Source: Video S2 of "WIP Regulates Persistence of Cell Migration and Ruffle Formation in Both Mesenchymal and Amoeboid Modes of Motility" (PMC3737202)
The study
The authors compare cells with and without WIP, using mouse B lymphocytes (amoeboid movement) and mouse lung fibroblasts (mesenchymal movement), to test what WIP does in cell motility and in actin-rich membrane structures.

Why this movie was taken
To follow WIP itself in live B cells. Cells of the mouse B cell line 2PK3 were transiently transfected with WIP-GFP, so expression may differ between cells, and used 24 h later. They were placed on an artificial planar lipid bilayer containing the adhesion molecule ICAM-1 and uniformly coated with the chemokine CXCL13 (no gradient). Three panels show the same field: left, DIC (cell shape); middle, WIP-GFP (green); right, IRM, displayed in cyan, which reports contact between cell and membrane (close contact appears dark). Images are at the contact plane. Playback is 2 frames/s; the real frame interval for this movie is not clearly stated, and no clock or scale bar is visible.

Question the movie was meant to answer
Where is WIP at the contact plane of a B cell on this substrate, and how does its distribution relate over time to cell shape and contact?

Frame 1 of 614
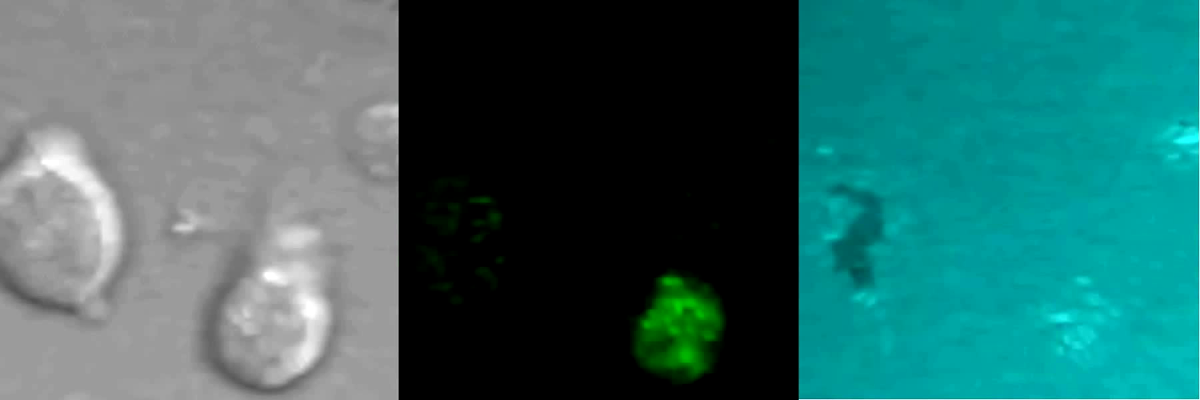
These B cells have the parts needed for amoeboid crawling: the receptor CXCR5 senses CXCL13, the integrin LFA-1 grips ICAM-1, and cortical actin pushes out a front while myosin pulls up the rear. From other work, WIP binds and stabilises WASP and also binds actin filaments, linking signals at the membrane to Arp2/3-driven branching. Because CXCL13 coats the bilayer evenly, it can stimulate adhesion and movement but gives no direction, so any polarity must arise within the cell. The experiment asks whether WIP follows the protrusions, the adhesive contact or neither.

The cells start in different states. The strong WIP-GFP expresser has a round body with a blunt extension on one side, yet shows only bright interference and no clear dark patch, so it is probably lying close to the bilayer without broad tight adhesion. Its WIP is mottled across the body, with a modest patch near the base of the extension; some of this may be cytosolic protein from just above the contact plane. Its neighbour, pear-shaped with a small knob opposite its narrow end, already grips the bilayer through an irregular dark contact, but its WIP-GFP is too faint to map confidently. A third cell has no detectable WIP-GFP. One frame cannot show which extensions are fronts.

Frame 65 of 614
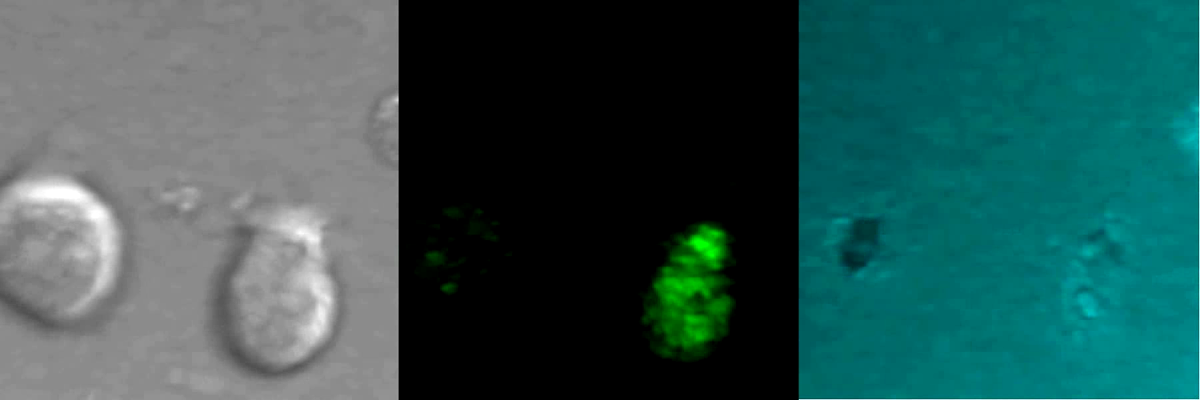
The strongly expressing cell is bringing its extension down onto the bilayer, and WIP appears there as contact begins. WIP-GFP shows first as a faint patch beyond the body, then as a strand joined to it, and finally as a bright knob that broadens and merges with the body's signal. Small dark contacts form beneath this knob late in the interval, where there were none before. The body has shifted only slightly that way, so the extension is probably becoming the front.

The extension already existed, so part of the WIP rise must reflect cytoplasm entering the contact plane. The knob now matches or exceeds the thicker body in brightness, which hints at local enrichment, perhaps with WASP on new branched actin, but there is no volume marker to prove it.

The neighbour goes the other way: it loses its knob and narrow end, rounds up, and its contact shrinks to a compact patch, as expected if protrusion stops and LFA-1 adhesions release at the edges.

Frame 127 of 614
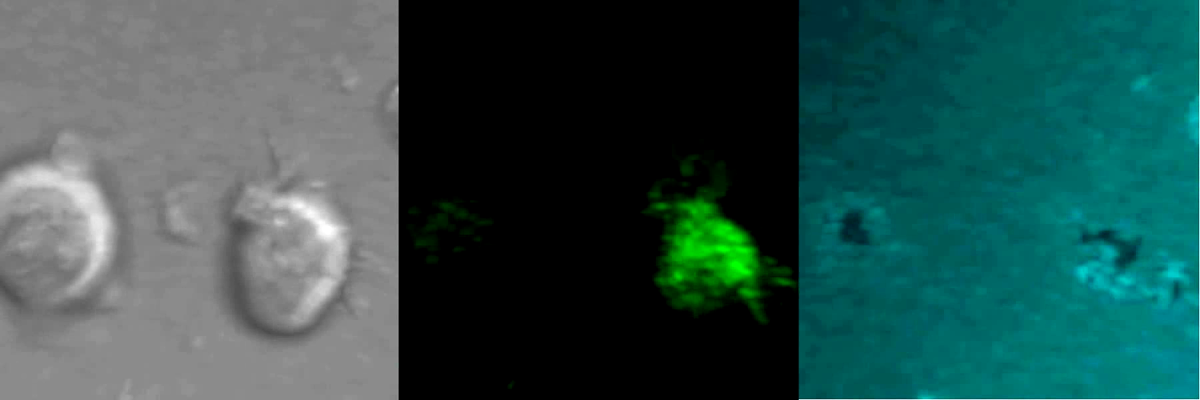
The strong expresser swaps its single extension for several thin protrusions while gripping the bilayer more firmly. The WIP-rich knob broadens into ruffles and merges with the body, which shifts toward it. Thin spikes then emerge along one flank, and a ruffled margin persists at the old extension site. I earlier called that extension the probable front; it now looks like one site of protrusion among several, as might happen when uniform CXCL13 gives no direction.

WIP-GFP enters the flank spikes and, more faintly, the ruffled margin. Because the body has not withdrawn from these spikes, they are probably growing protrusions rather than retraction fibres. Meanwhile, scattered dark contacts develop into an irregular patch under the cell, probably through LFA-1 binding ICAM-1. WIP is strongest on this side of the body and largely overlaps the growing contact, where it reaches about one and a half times the cell's median. WIP therefore accompanies both protrusion and the first tight contacts, although its bright zone also extends beyond them.

The neighbour stays round on a small, fluctuating contact, with a bleb-like bump at its edge.

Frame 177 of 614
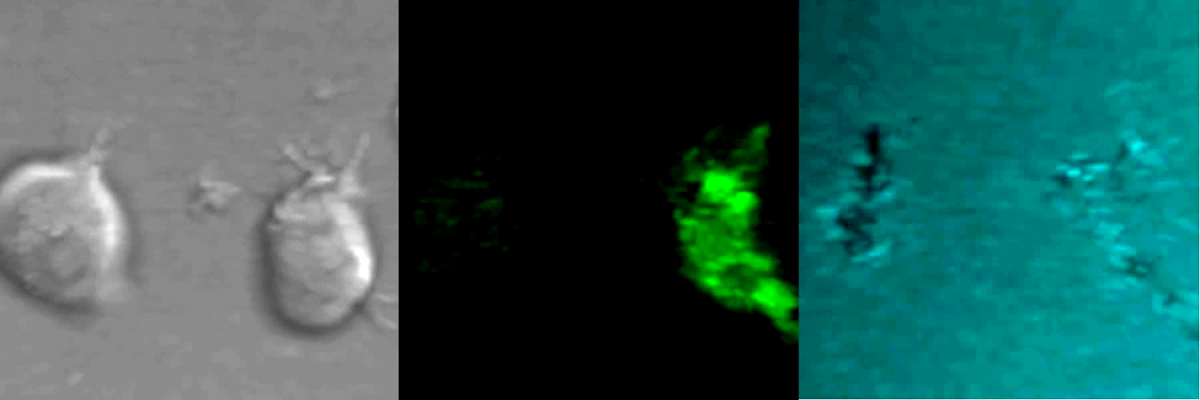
The strong expresser spreads at the contact plane and splits its protrusive activity between two sites, with WIP gathering at both. The WIP-GFP footprint grows by roughly 40% as the ruffled margin fills and the thin flank spikes give way to a broad, WIP-rich lobe. Bright patches then build at the base of the slender protrusions on the ruffled side. The body edges toward the flank without committing to either site, so there is still no single front. WIP-WASP complexes are probably concentrating where branched actin is forming, though thicker ruffles could also raise the signal.

Its adhesion divides too: the central dark patch breaks into small contacts near each protrusive site. Over one contact that seems to persist, WIP fades from well above the cell's typical level to slightly below it, leaving a WIP-poor gap. WIP may therefore leave a contact as it ages.

The neighbour is repolarising. Its bump sharpens into thin processes, so it may not have been a simple bleb; the body tapers toward them, and its compact contact abruptly lengthens that way, probably through new LFA-1 engagement.

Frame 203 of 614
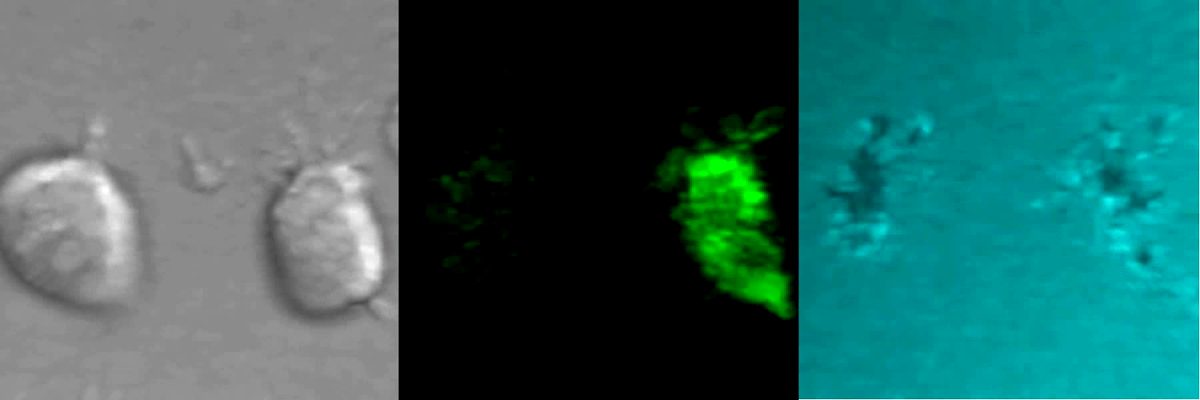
The strong expresser now favours its ruffled pole over the flank. WIP-GFP spreads from separate patches into a broad, bright band along the body edge behind the ruffles, and dim WIP-containing processes fan out beyond it. The body shifts slightly toward this pole while the flank lobe draws back a little, losing its string of outer contacts. Competition for actin regulators, or myosin-driven retraction of the flank, could explain this bias, but neither is visible.

Small contacts beneath the WIP-rich pole join into a branched dark patch, probably as LFA-1 engages behind the protrusions. As under the cell's first contacts, WIP is bright over this growing adhesion, at first about twice the cell's median. A WIP-poor gap still overlies the older flank contact, so tight contact alone does not hold WIP there; WIP may mark newly forming contacts.

The neighbour's repolarisation stalls: its taper rounds off, leaving a slender, knob-tipped process. Its contact broadens, though a shift in IRM background makes its apparent weakening unreliable.

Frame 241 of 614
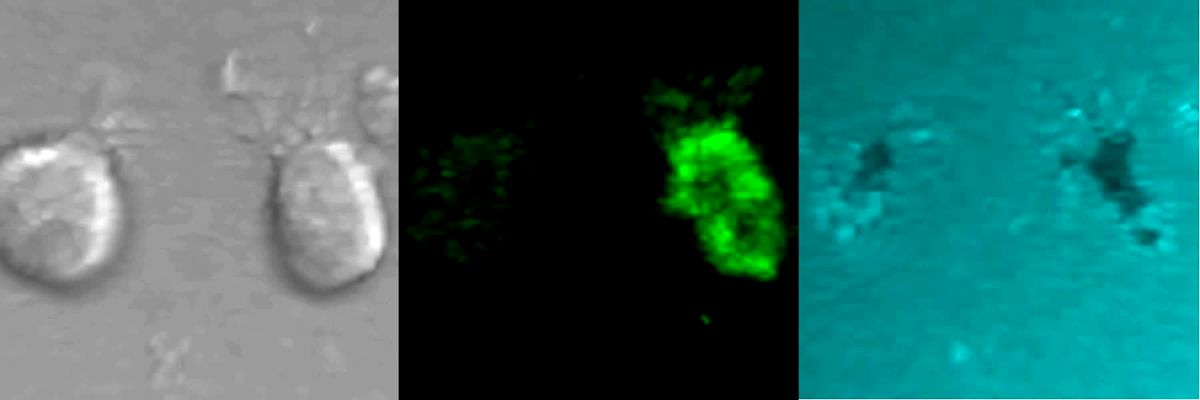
The strong expresser keeps its polarity while joining its scattered adhesions into one elongated contact. Fine dark patches fuse beneath the ruffled pole and extend back under the body, as expected if more LFA-1 engages ICAM-1. WIP-GFP rearranges around this contact: the strong band persists behind the ruffles and overlaps the contact's leading end, but further back WIP forms rims around two dim zones lying roughly over the dark contact. This supports the idea that WIP marks active or newly formed edges rather than established adhesion, though an organelle or uneven membrane height could also leave such gaps.

WIP-containing processes keep fanning out at the pole, one brightening as a club before dimming, while the flank tip blunts. All three cells shift together by a similar distance, so field drift is likely; my earlier use of body displacement as evidence for a front needs caution.

The neighbour rounds up further, and its long contact shrinks to a small patch despite fine processes, suggesting that they do not secure broad adhesion.

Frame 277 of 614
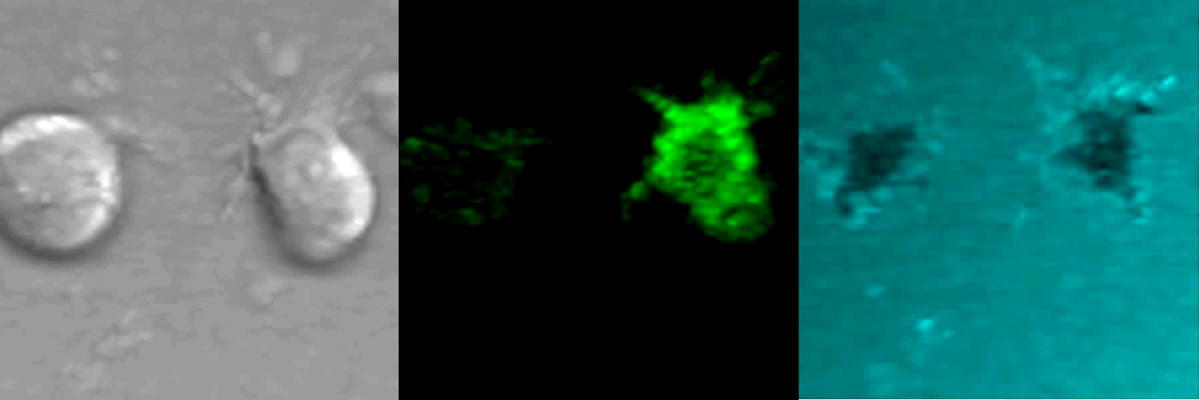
The strong expresser is concentrating both grip and WIP at its ruffled pole while its rear lets go. The long contact loses its rearward extension and becomes a compact, roughly triangular patch under the front half of the cell, probably as LFA-1 bonds release behind and persist or form ahead. WIP-GFP changes in parallel: the rear rim fades, and the two dim zones give way to one above the dark contact, enclosed by a bright front and flanks. This strengthens the idea of WIP at active contact margins, although lifting of the rear could also dim its signal there.

WIP also enters a process at the pole, which becomes a straight club and then thins, and a new knobbed process on the adjoining flank. Protrusion therefore remains multidirectional, and shared field drift still obscures any true crawling.

The neighbour stays round yet expands its contact into a broad dark patch. My earlier link between rounding and adhesion loss was too simple: a B cell can strengthen close contact without elongating.

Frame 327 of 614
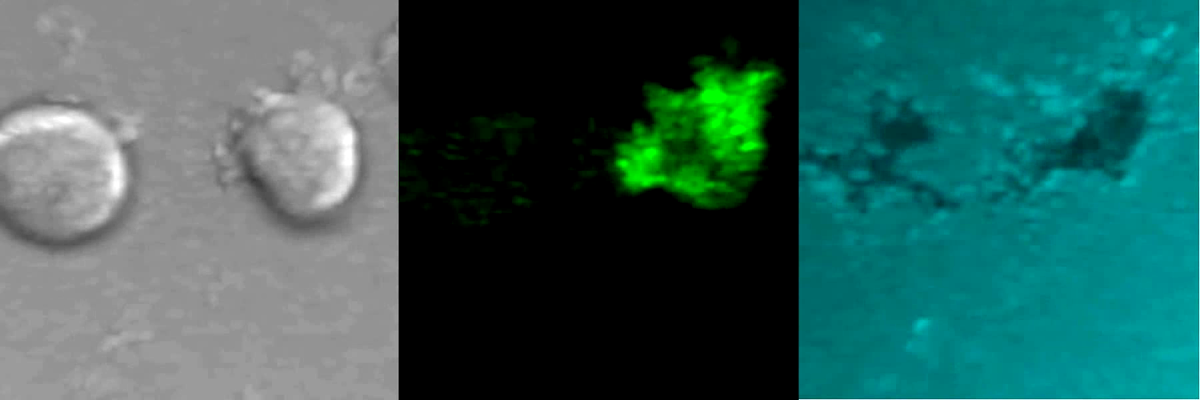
The strong expresser pulls its rear in and divides its WIP between two protrusive sites. The body shortens into a rounder form, and its rear moves toward the ruffled pole about three times as far as the neighbour shifts, so this is real retraction beyond drift, probably driven by myosin. WIP-GFP first forms a ring around the dim centre. On the flank facing the neighbour, opposite the cell's first flank lobe, the thin process gives way to a new broad, ruffled lobe. The ring then breaks up into a bright cap at the pole and a second bright patch in this lobe. My earlier reading of WIP concentrating at one pole therefore described only a passing state.

Adhesion follows: the triangular contact stretches into a band between the two sites, probably through new LFA-1 engagement toward the lobe. WIP dims over the band's middle but overlaps its polar end, so it is neither excluded from close contact nor a simple marker of it.

The neighbour stays round while its broad contact breaks into a smaller patch and branching strands, showing that close contact can reorganise without a body shape change.

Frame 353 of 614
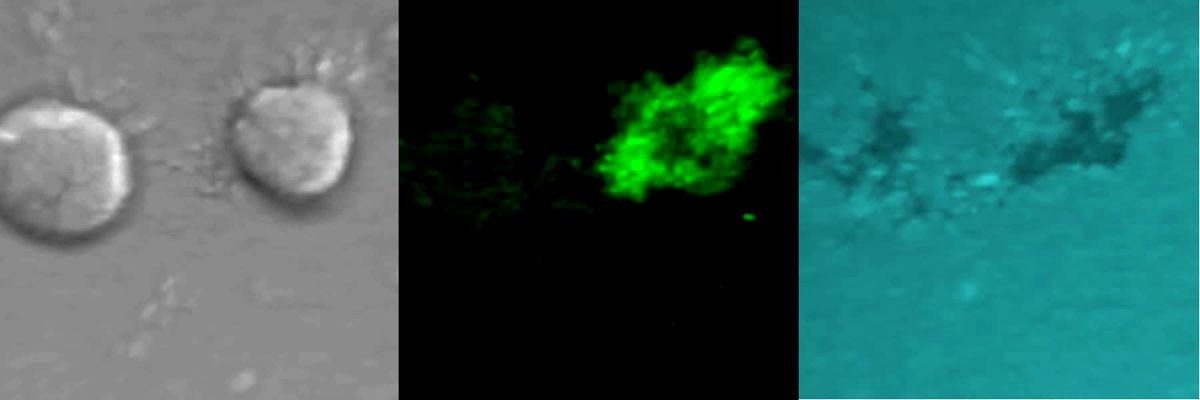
The strong expresser stretches its footprint along one axis, with a WIP-rich zone at each end, while its body rounds up above it. WIP-GFP extends beyond the body at both the ruffled pole and the flank lobe, where the cell must be thin. It stays dim beneath the thick middle, so cytosolic volume alone does not explain the pattern; WIP is probably enriched on cortical actin in these thin sheets. The lobe first narrows to a point, then becomes blunt and bright again.

The contact lengthens with this axis, pushing a new arm under the ruffled pole, probably through LFA-1 engagement. WIP is strong over both ends of the contact and weak over its middle, favouring new or active margins. The body shifts slightly while the neighbour stays nearly still, but protrusion at two ends probably limits net crawling.

The neighbour stays round as its branching contact breaks into smaller fragments; its paler appearance is unreliable because overall IRM contrast has dropped.

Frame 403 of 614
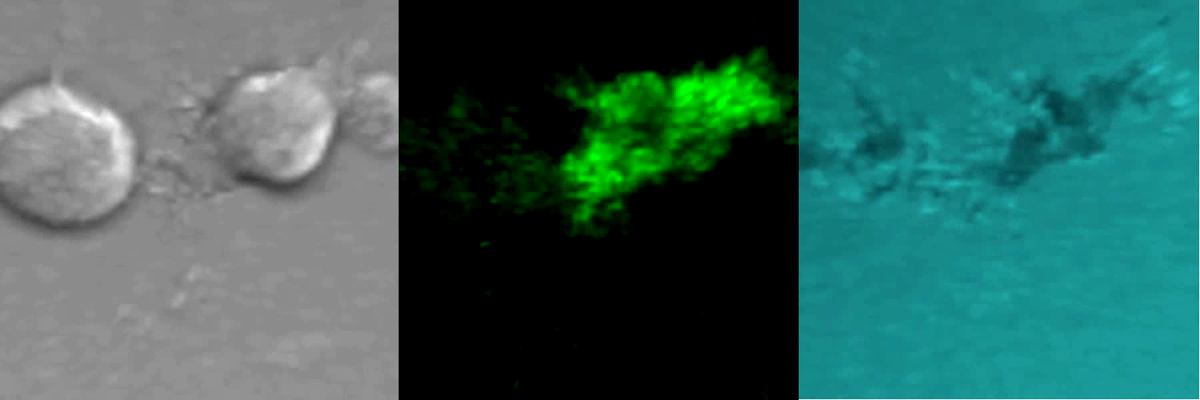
The strong expresser begins to reverse direction, its flank lobe now leading. WIP-GFP in the lobe spreads into frayed processes well beyond the body edge, and the body then shifts toward the lobe late in the interval while the neighbour moves little along that line. The order suggests that branched actin, probably supported by WIP-WASP, extends the lobe before the body follows, so two-ended protrusion did not fully stall the cell as I had suggested.

The opposite pole stays WIP-rich, so polarity is unresolved; a rounded body beside it may be another cell arriving or its own swollen ruffle. The footprint narrows, and the WIP-poor centre partly fills as a smaller ring forms alongside it, showing that such gaps are temporary.

The contact's polar arm thins while its middle stays dark. WIP in the lobe lies largely ahead of close contact, again linking it more to protrusion than grip.

The neighbour stays round on a small contact but extends a thin spike.

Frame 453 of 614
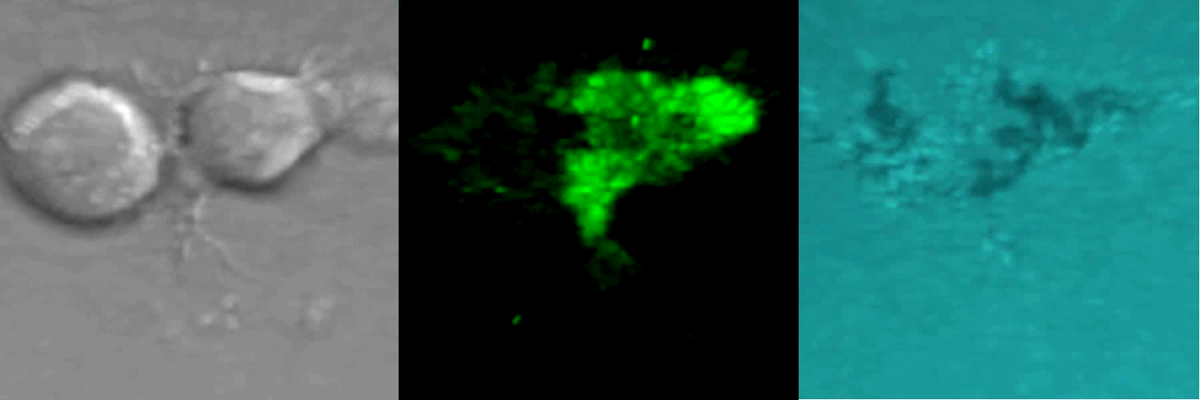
The strong expresser continues its reversal and sends a new branched process out of the flank lobe. Its body and the neighbour's converge until they nearly touch, which shared drift cannot explain. WIP-GFP first fills frayed, loop-like extensions, then a tapering stalk with a bright base and dim tip. WIP-WASP activity is probably greatest at the stalk's base, although the tip may simply be thinner.

At the opposite pole, WIP loses its frayed edge and condenses into a smooth, bright knob as that margin pulls back. High WIP therefore need not mean advance; compaction of retracting cortex could also raise its signal. The rounded body beyond this edge now lacks matching WIP, favouring a separate cell over a swollen ruffle.

The stalk shows no clear dark contact along its length, but its base stands on a distinct dark patch with bright WIP over it, so the cell probably grips behind the process rather than under its tip. A brief dark spot between the process and the neighbour lies outside the WIP signal, so its owner is uncertain. The main contact bends into an arc, its ends overlapping WIP-rich areas.

The neighbour stays round, loses its spike and rearranges its patchy contact.

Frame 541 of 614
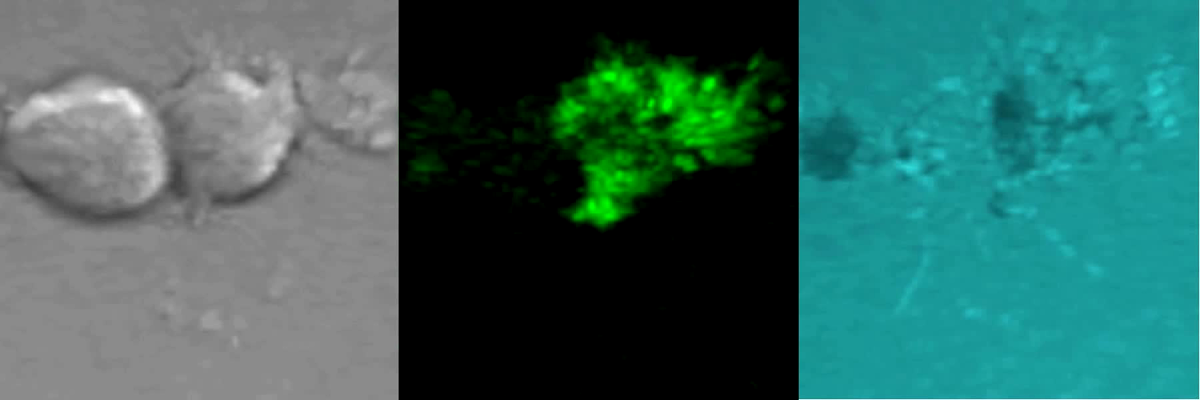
The strong expresser abandons its long flank process and resumes protruding around the opposite pole. WIP-GFP leaves the stalk's dim tip, and the stalk shortens into a blunt WIP-rich foot as the body edges closer and presses against the neighbour. Meanwhile the smooth polar knob sends out a spike that becomes a club, then breaks into a wide fringe of short WIP-containing processes. That knob was therefore not simply retracting cortex, as I suggested; its WIP-WASP pool may have been reused for new branched actin.

The WIP-rich contact under the stalk's base lasts through the first part of the interval, then breaks up. Close contact gathers into a compact patch beneath the body, with a small dark spot near the foot, probably as LFA-1 bonds release elsewhere. WIP is dimmer over much of the main patch but bright over the small spot, so it still does not simply mirror contact. Thin IRM lines extend beyond the foot without detectable WIP, possibly fine membrane tethers left during retraction.

The neighbour tapers away from the strong expresser and shifts its contact to the same side, forming a compact patch. The third cell stands out midway as a separate round body, then turns granular as the WIP fringe reaches its near side, blurring the border between them.

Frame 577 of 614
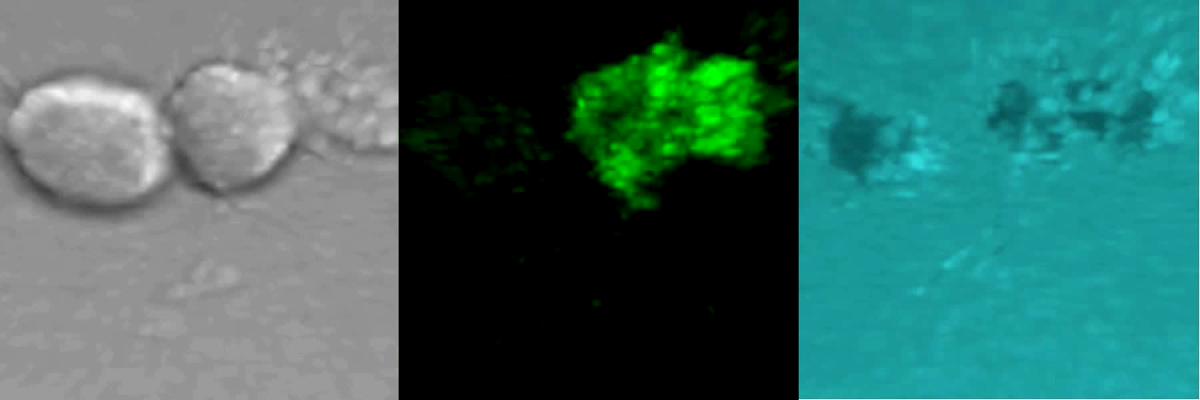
The strong expresser settles on its ruffled pole, drawing in the flank foot and moving its grip toward the protrusive side. The foot's WIP-GFP shortens and narrows toward the body as the spikes beneath it disappear and the body becomes smoother and rounder, consistent with actin disassembly and cortical tension. WIP at the pole condenses from a frayed fringe into a broad, bright lobe beside the body. This lobe now lies over much of the granular region where the third cell stood, so the strong expresser is either spreading its own ruffled lamella there or pushing it beneath that cell.

The dark contact beneath the body shrinks while patches appear and grow under the lobe, probably through LFA-1 engagement there. Strong WIP over these new patches again links it to newly forming, active contact. The body hardly moves, so protrusion and adhesion are redistributing without clear crawling.

The fine IRM lines change position away from the retracting foot, weakening my tether reading. The neighbour loses its taper and becomes a broad oblong beside the strong expresser, while its contact shifts and broadens toward that cell.

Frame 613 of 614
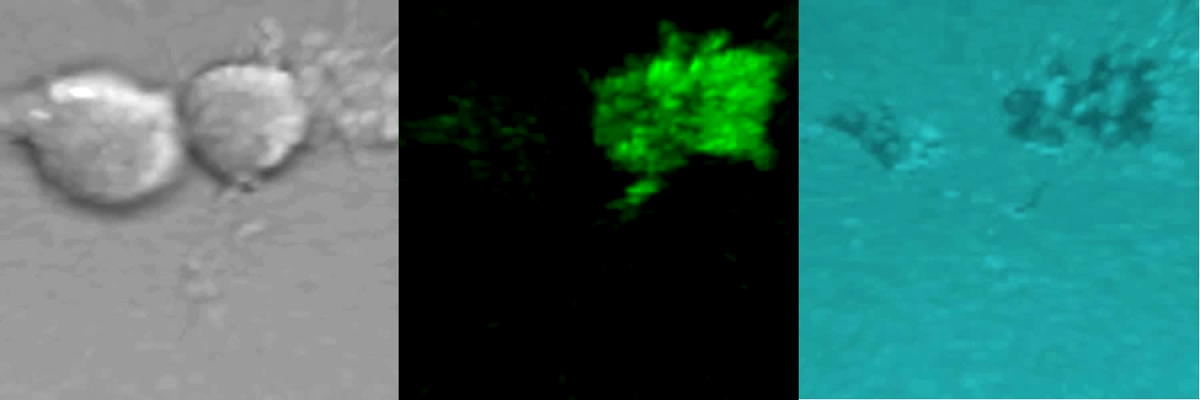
The strong expresser consolidates its grip under the WIP-rich lobe but does not fully give up its opposite flank. Separate dark contacts beneath the lobe join into a branched network, probably as LFA-1 engages more ICAM-1, while WIP-GFP stays broad and bright above it. Under the body, WIP briefly forms a rim around a dim zone near the older contact, then partly fills it, so the gap is again temporary.

The flank foot first becomes a WIP-containing strand apparently separated from the body, then a thin bridge and finer tips appear; the link probably rose out of the contact plane rather than breaking. My earlier view that the foot was simply drawn in was incomplete. A fine dark contact line appears nearby.

The neighbour tapers away from the strong expresser as its contact shrinks and fragments, perhaps forming a trailing end. Overall, WIP best follows changing protrusions and active contact, not tight adhesion alone, but without a volume or actin marker this remains a correlation.

